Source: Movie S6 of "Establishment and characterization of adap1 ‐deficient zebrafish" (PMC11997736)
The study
The authors use CRISPR-Cas9 to make two zebrafish lines with frameshift mutations in adap1 (alleles uy70 and uy71), a gene encoding an ArfGAP protein with two PH domains, and examine morphology, early movements, neural gene expression and adult behaviour.

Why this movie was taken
It is part of the test of early locomotor activity, in which wild-type and mutant embryos are touched on the trunk with an eyelash. By its caption, this one shows an adap1 uy71/uy71 homozygous mutant (7 bp deleted in total) at 28 h post-fertilization; companion movies show wild type and uy70/uy70. The frames fit a touch test, but carry no label confirming the genotype. Single greyscale panel, stereomicroscope with a high-speed camera; no fluorescent marker. The dark, thin tool entering from the right in the first frame is presumably the eyelash probe. Frame rate, duration and scale are not given; many of the file's frames are repeats (about 144 distinct out of 1200).

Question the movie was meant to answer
How, if at all, does this mutant embryo respond to touch on the trunk?

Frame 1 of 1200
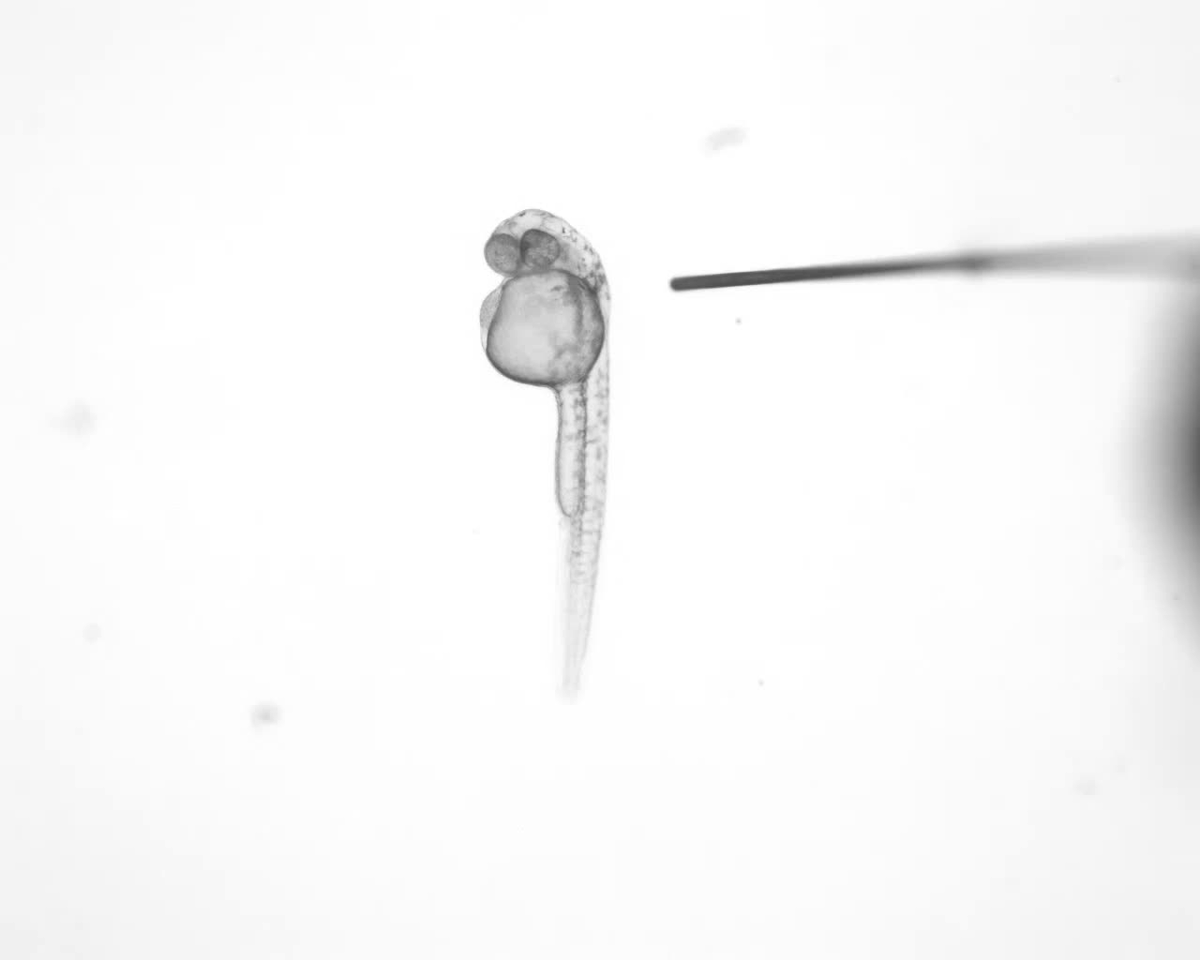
The embryo is at rest, and its touch-escape circuit has not yet been challenged: the trunk and tail lie straight, and a clear gap separates the probe tip from the dorsal side behind the head. At about this age, zebrafish are known to be shifting from simple touch-evoked coiling, which appears near 21 h, to coils followed by swimming, from about 27 h. Touch on the trunk excites Rohon-Beard sensory neurons, whose endings lie in the skin. They drive spinal interneurons and, through ascending connections, hindbrain reticulospinal neurons; motor neurons then contract the segmental muscle on one side, and crossed inhibition lets the sides alternate. None of these cells is resolved here, so movement must report on the whole chain.

The visible body plan suits the task: paired eyes, a round yolk with its extension, a segmented trunk, a tapering tail, and scattered melanophores, with no gross deformity. The yolk still feeds the embryo and adds drag.

ADAP1 is a phosphoinositide-binding ArfGAP linked in mammalian neurons to Arf6, membrane traffic and dendrite growth. The test asks whether an embryo captioned as lacking it can still sense touch, coil and swim. One still posture cannot answer that; quiescence between movements is normal.

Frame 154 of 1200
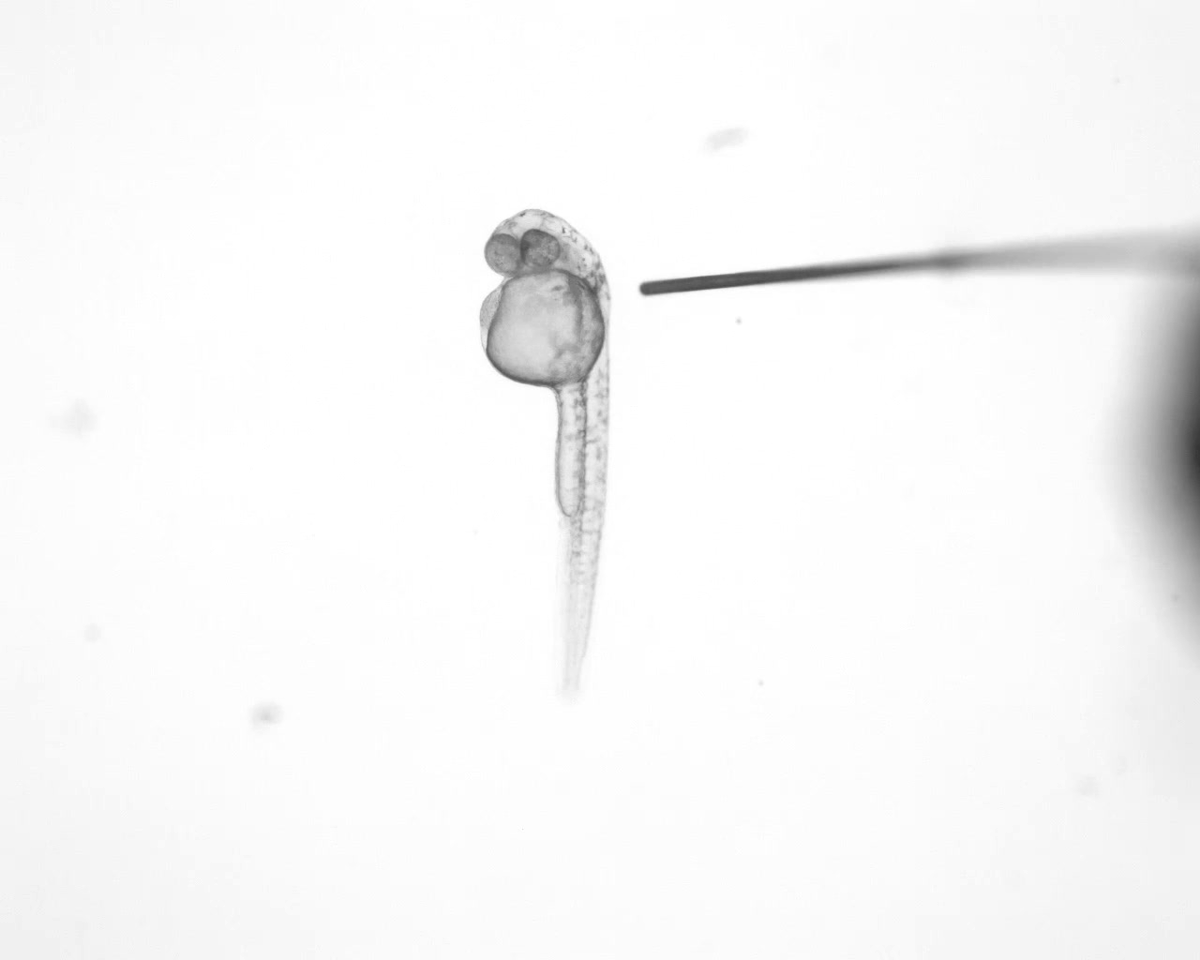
The embryo stays quiescent while the probe closes roughly half the gap to the back of its head. Trunk, tail and yolk hold the same position in every sampled frame, so no segmental muscle contraction strong enough to bend the body is visible. The tip still stops short of the skin, so the Rohon-Beard endings (or the trigeminal endings that cover the head) have probably had no adequate stimulus, and this stillness is not a failed touch response.

Indifference to a nearby object is also expected at this age: in wild-type zebrafish, retinal circuits and lateral-line hair cells do not yet drive behaviour, leaving skin contact as the main trigger. Spontaneous coiling is known to peak near 19 h and to be infrequent by about 27 h, so a short pause without coils is unremarkable. The interval gives a quiet baseline against which a movement at contact could be credited to touch; it says nothing yet about loss of Adap1.

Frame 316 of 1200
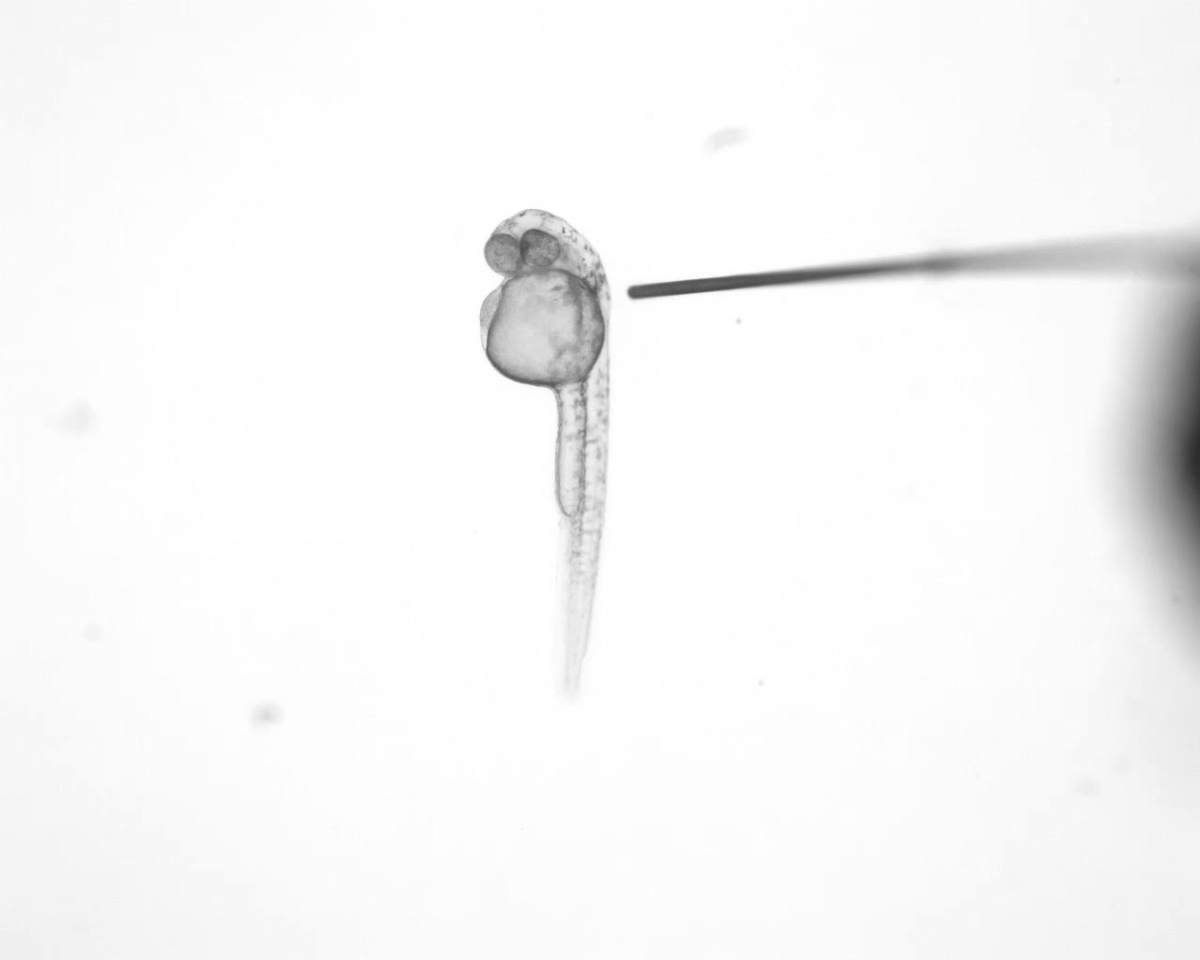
The embryo remains quiescent and untouched. The probe creeps a little nearer the back of the head, then hovers with a narrow strip of water still between its tip and the skin. Head, yolk, trunk and tail keep the same outline in every sampled frame, so no coil or visible twitch occurs, although a brief movement between samples cannot be ruled out.

Any water pushed ahead of this slow probe has evidently not been enough to trigger the motor circuit. That fits a response that depends on the skin being deformed: Rohon-Beard and trigeminal endings lie in the epidermis, and probably nothing has yet indented it. The unchanged straight posture extends the quiet baseline, making a chance spontaneous coil a weaker explanation for any movement that begins right at contact. Whether this embryo can sense touch and respond is still untested.

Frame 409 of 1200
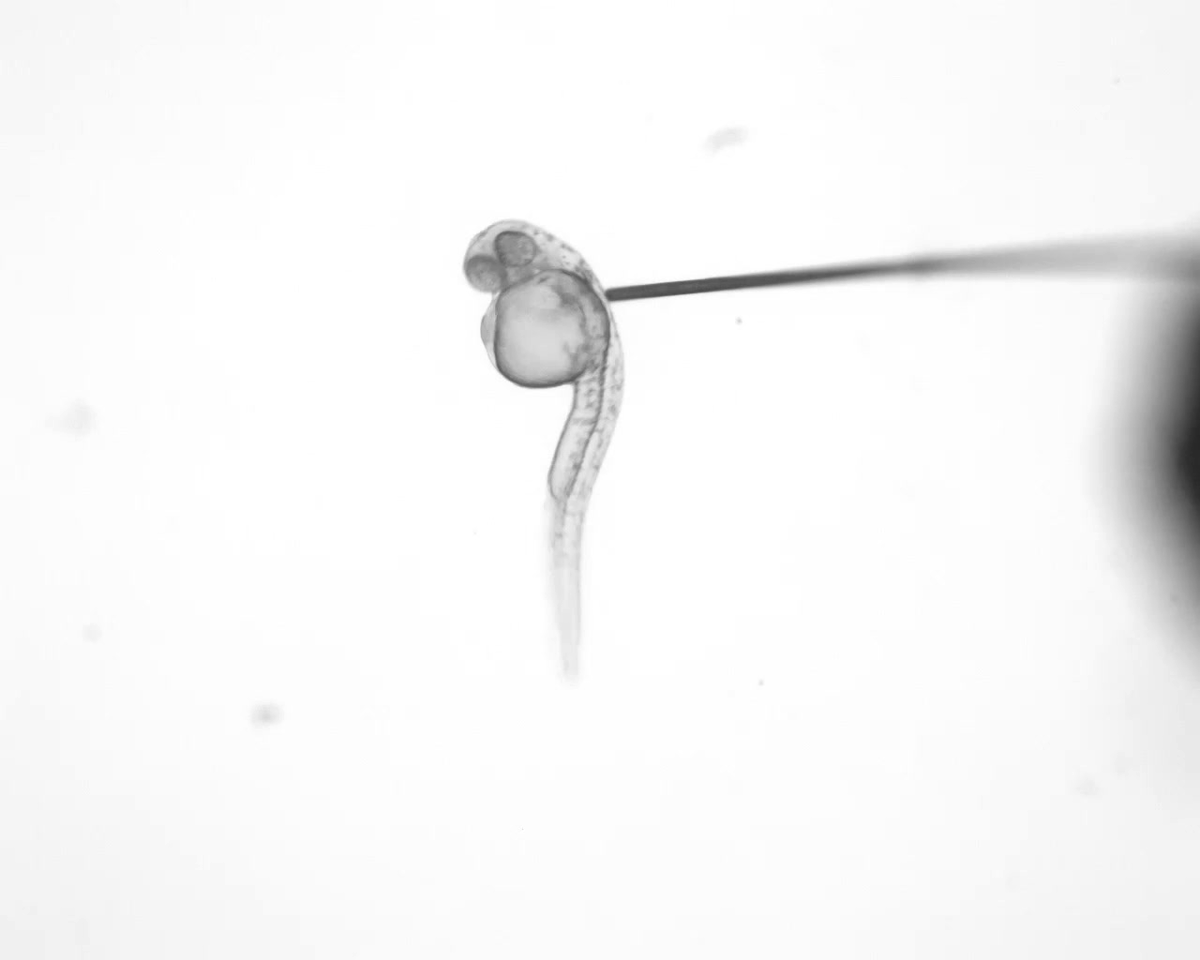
The embryo has begun a touch response: segmental muscle in the anterior trunk is bending the body soon after the probe reaches the skin. The tip meets the dorsal surface behind the head by about frame 375. By 395 the head and yolk have shifted away from it by about 1% of a yolk diameter while trunk and tail stay still, probably a slight nudge, and the body remains straight through 403. The next distinct image, from about 405 and still present at 409, shows the bend: the head has swung and tilted away, the trunk arches behind the yolk and the tail has barely shifted.

Passive pushing is a poor explanation for the bend, because the probe advances only slightly and the trunk just tailward of it bulges toward the probe side. More likely, Rohon-Beard or trigeminal endings have excited hindbrain and spinal neurons that drive motor neurons on one side, launching the first coil. The lagging tail fits contraction starting rostrally, with drag adding delay.

The onset after a long quiet baseline argues against a spontaneous coil. If the caption's genotype is right, loss of Adap1 has not abolished the path from skin to muscle; latency, coil strength and swimming remain unjudged.

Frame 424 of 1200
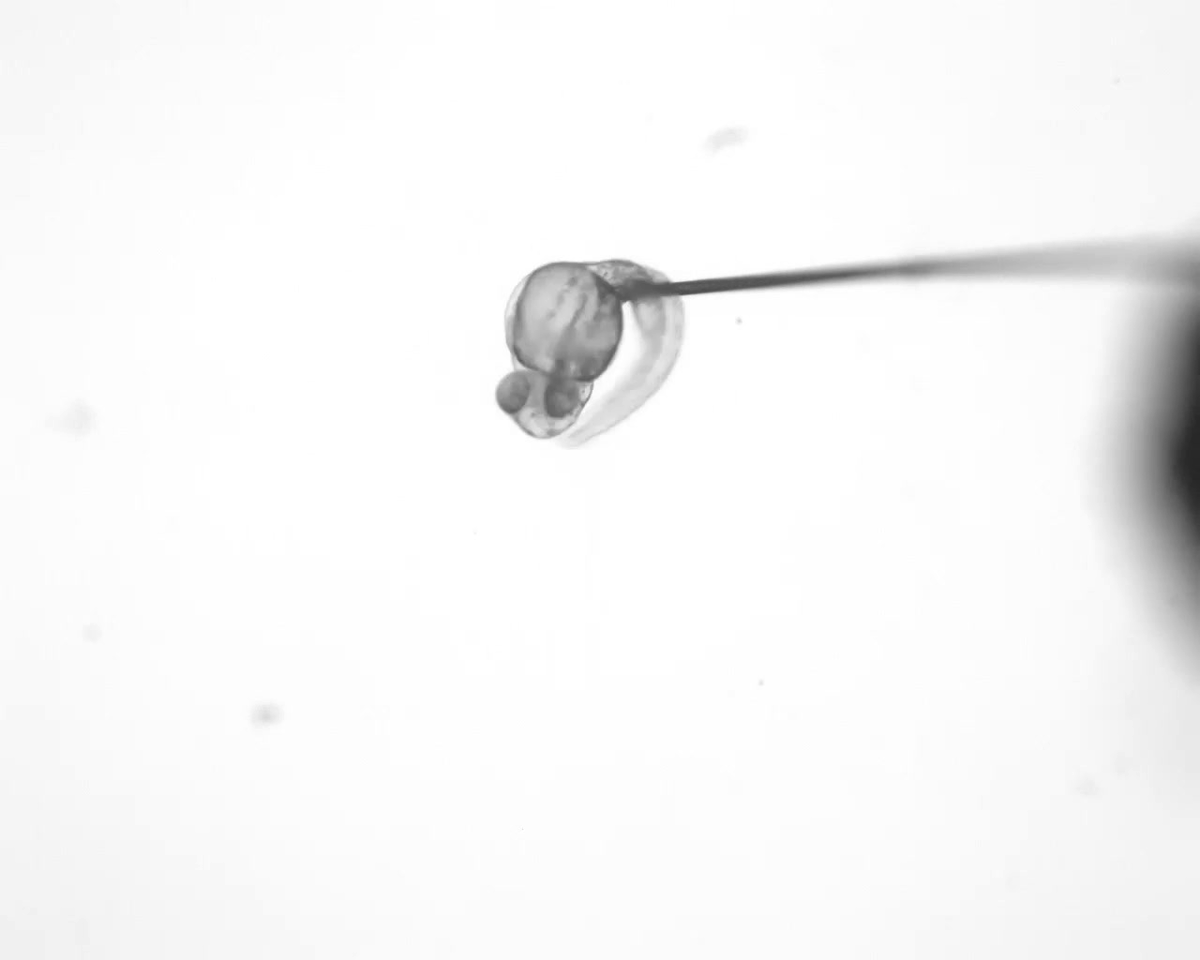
The embryo completes a full-amplitude first coil: its segmental muscle bends the body into a tight C until the tail tip reaches the head. The trunk behind the yolk flexes sharply first while the tail trails with a slight opposite curve; the tail then whips round. This sequence fits the earlier idea of rostral contraction with tail drag. The probe hardly moves, so muscle must power the bend. The body also rolls, bringing the yolk and both eyes into view, so its apparent curvature is only approximate.

A deep C requires one flank to shorten while the other yields. Crossed glycinergic inhibition probably keeps the opposite motor neurons quiet; in zebrafish lacking that inhibition, both sides contract together and the trunk shortens instead. Nothing like that appears here.

If the genotype is as captioned, motor output and muscle force without Adap1 suffice for a strong coil. Relaxation, a counter-coil and swimming are still untested, and speed cannot be measured without the frame rate.

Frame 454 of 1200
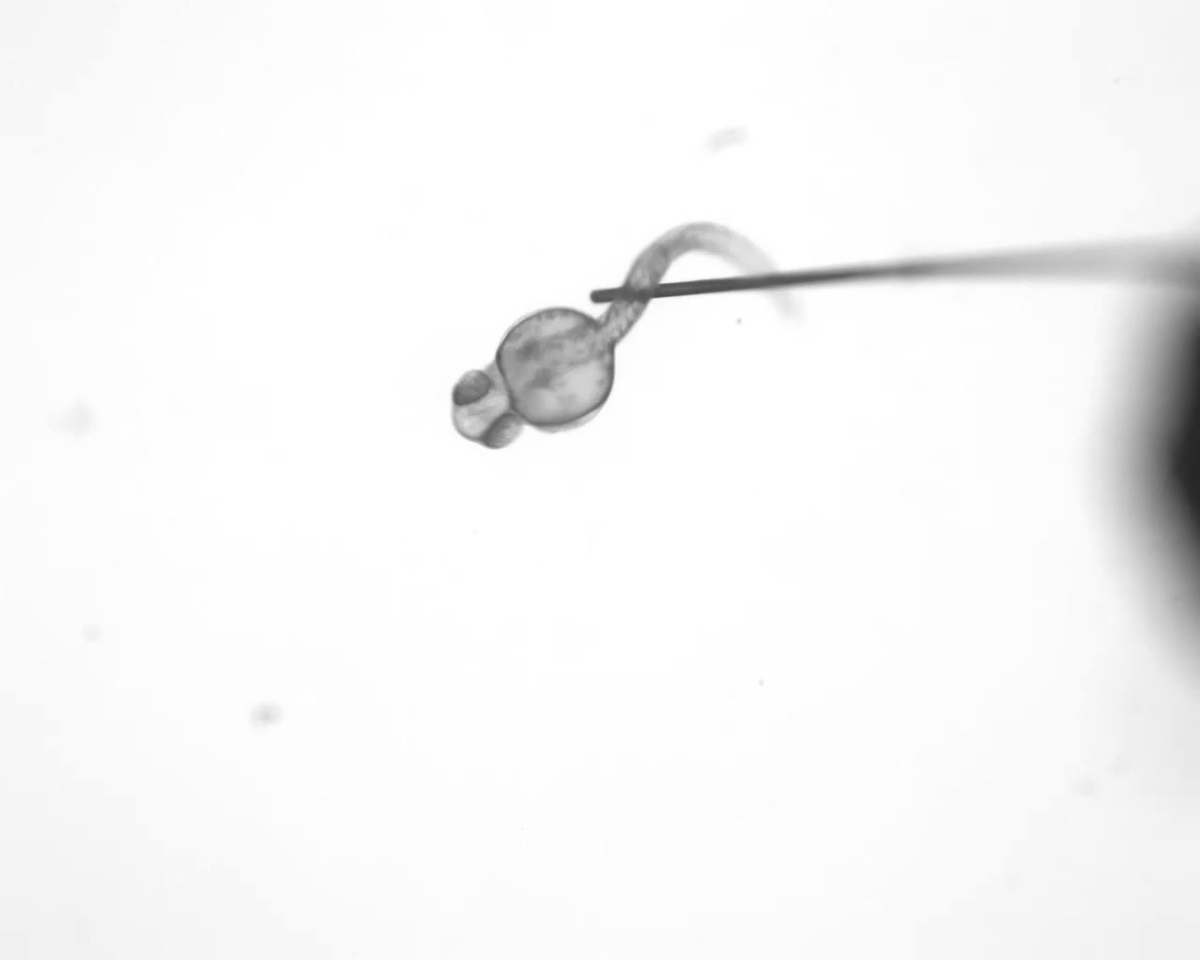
The embryo has come out of its first coil and is in the next phase of the response: the head and tail have separated, and the body now forms an open S. The trunk just behind the yolk bends slightly one way, while the tail still curves in the sense of the first coil. Such a shape fits a counter-bend starting rostrally before the tail has followed, probably as crossed inhibition of the second flank ends and its motor neurons fire. Elastic recoil with tail drag could give a similar shape, and the body has rolled, so which flank is active is uncertain.

The yolk has shifted by less than its own diameter, so uncoiling has mostly redirected the head; swimming is not yet shown. The unchanged posture from 444 to 454 probably reflects repeated frames, not a held contraction. If the genotype is as captioned, the flank can release a strong coil without Adap1, which argues against sustained, tetanus-like contraction.

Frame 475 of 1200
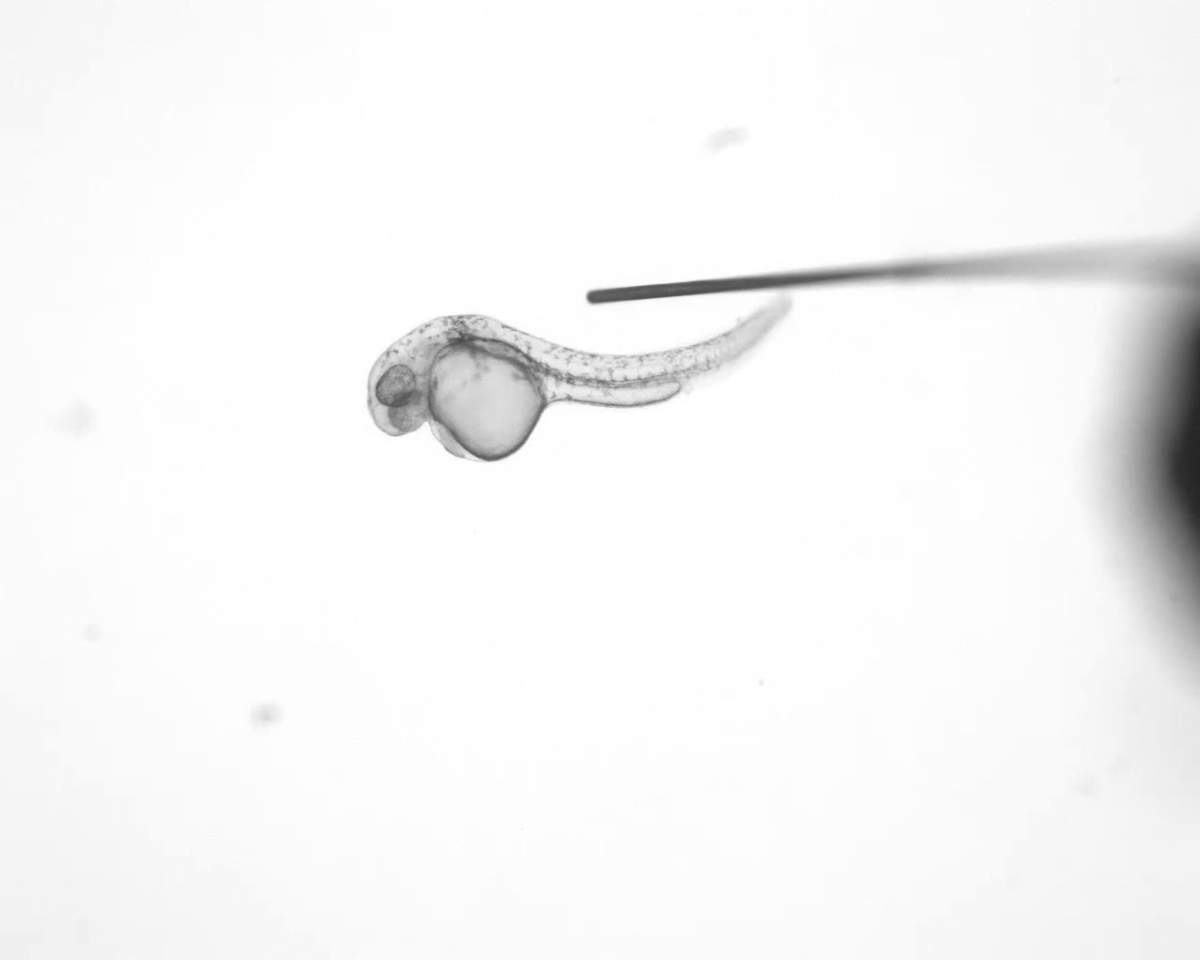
The embryo's tail now follows the trunk into the counter-bend. By about frame 455 the curve that the tail kept from the first coil has reversed, and the tail stands up across the probe, nearly at right angles to the trunk. A bend that reverses in the trunk first and the tail later strengthens the case for activation of the opposite flank from head to tail. Elastic recoil alone should mostly straighten the body, not carry the tail well past straight. The roll back to an oblique side view makes this bend look dorsal, though myotomes bend the body mainly sideways; the defocused tail fits movement out of the plane.

By 475 the tail has unbent by more than half but still points about 35-40° away from the trunk line, probably as motor drive wanes and muscle relaxes. The whole embryo has moved head-first by about half a yolk diameter, in shrinking steps, so drag is slowing it; the tail's return sweep may still add some thrust. If the genotype is as captioned, a bend each way probably persists without Adap1, but repeated swimming strokes are not yet shown.

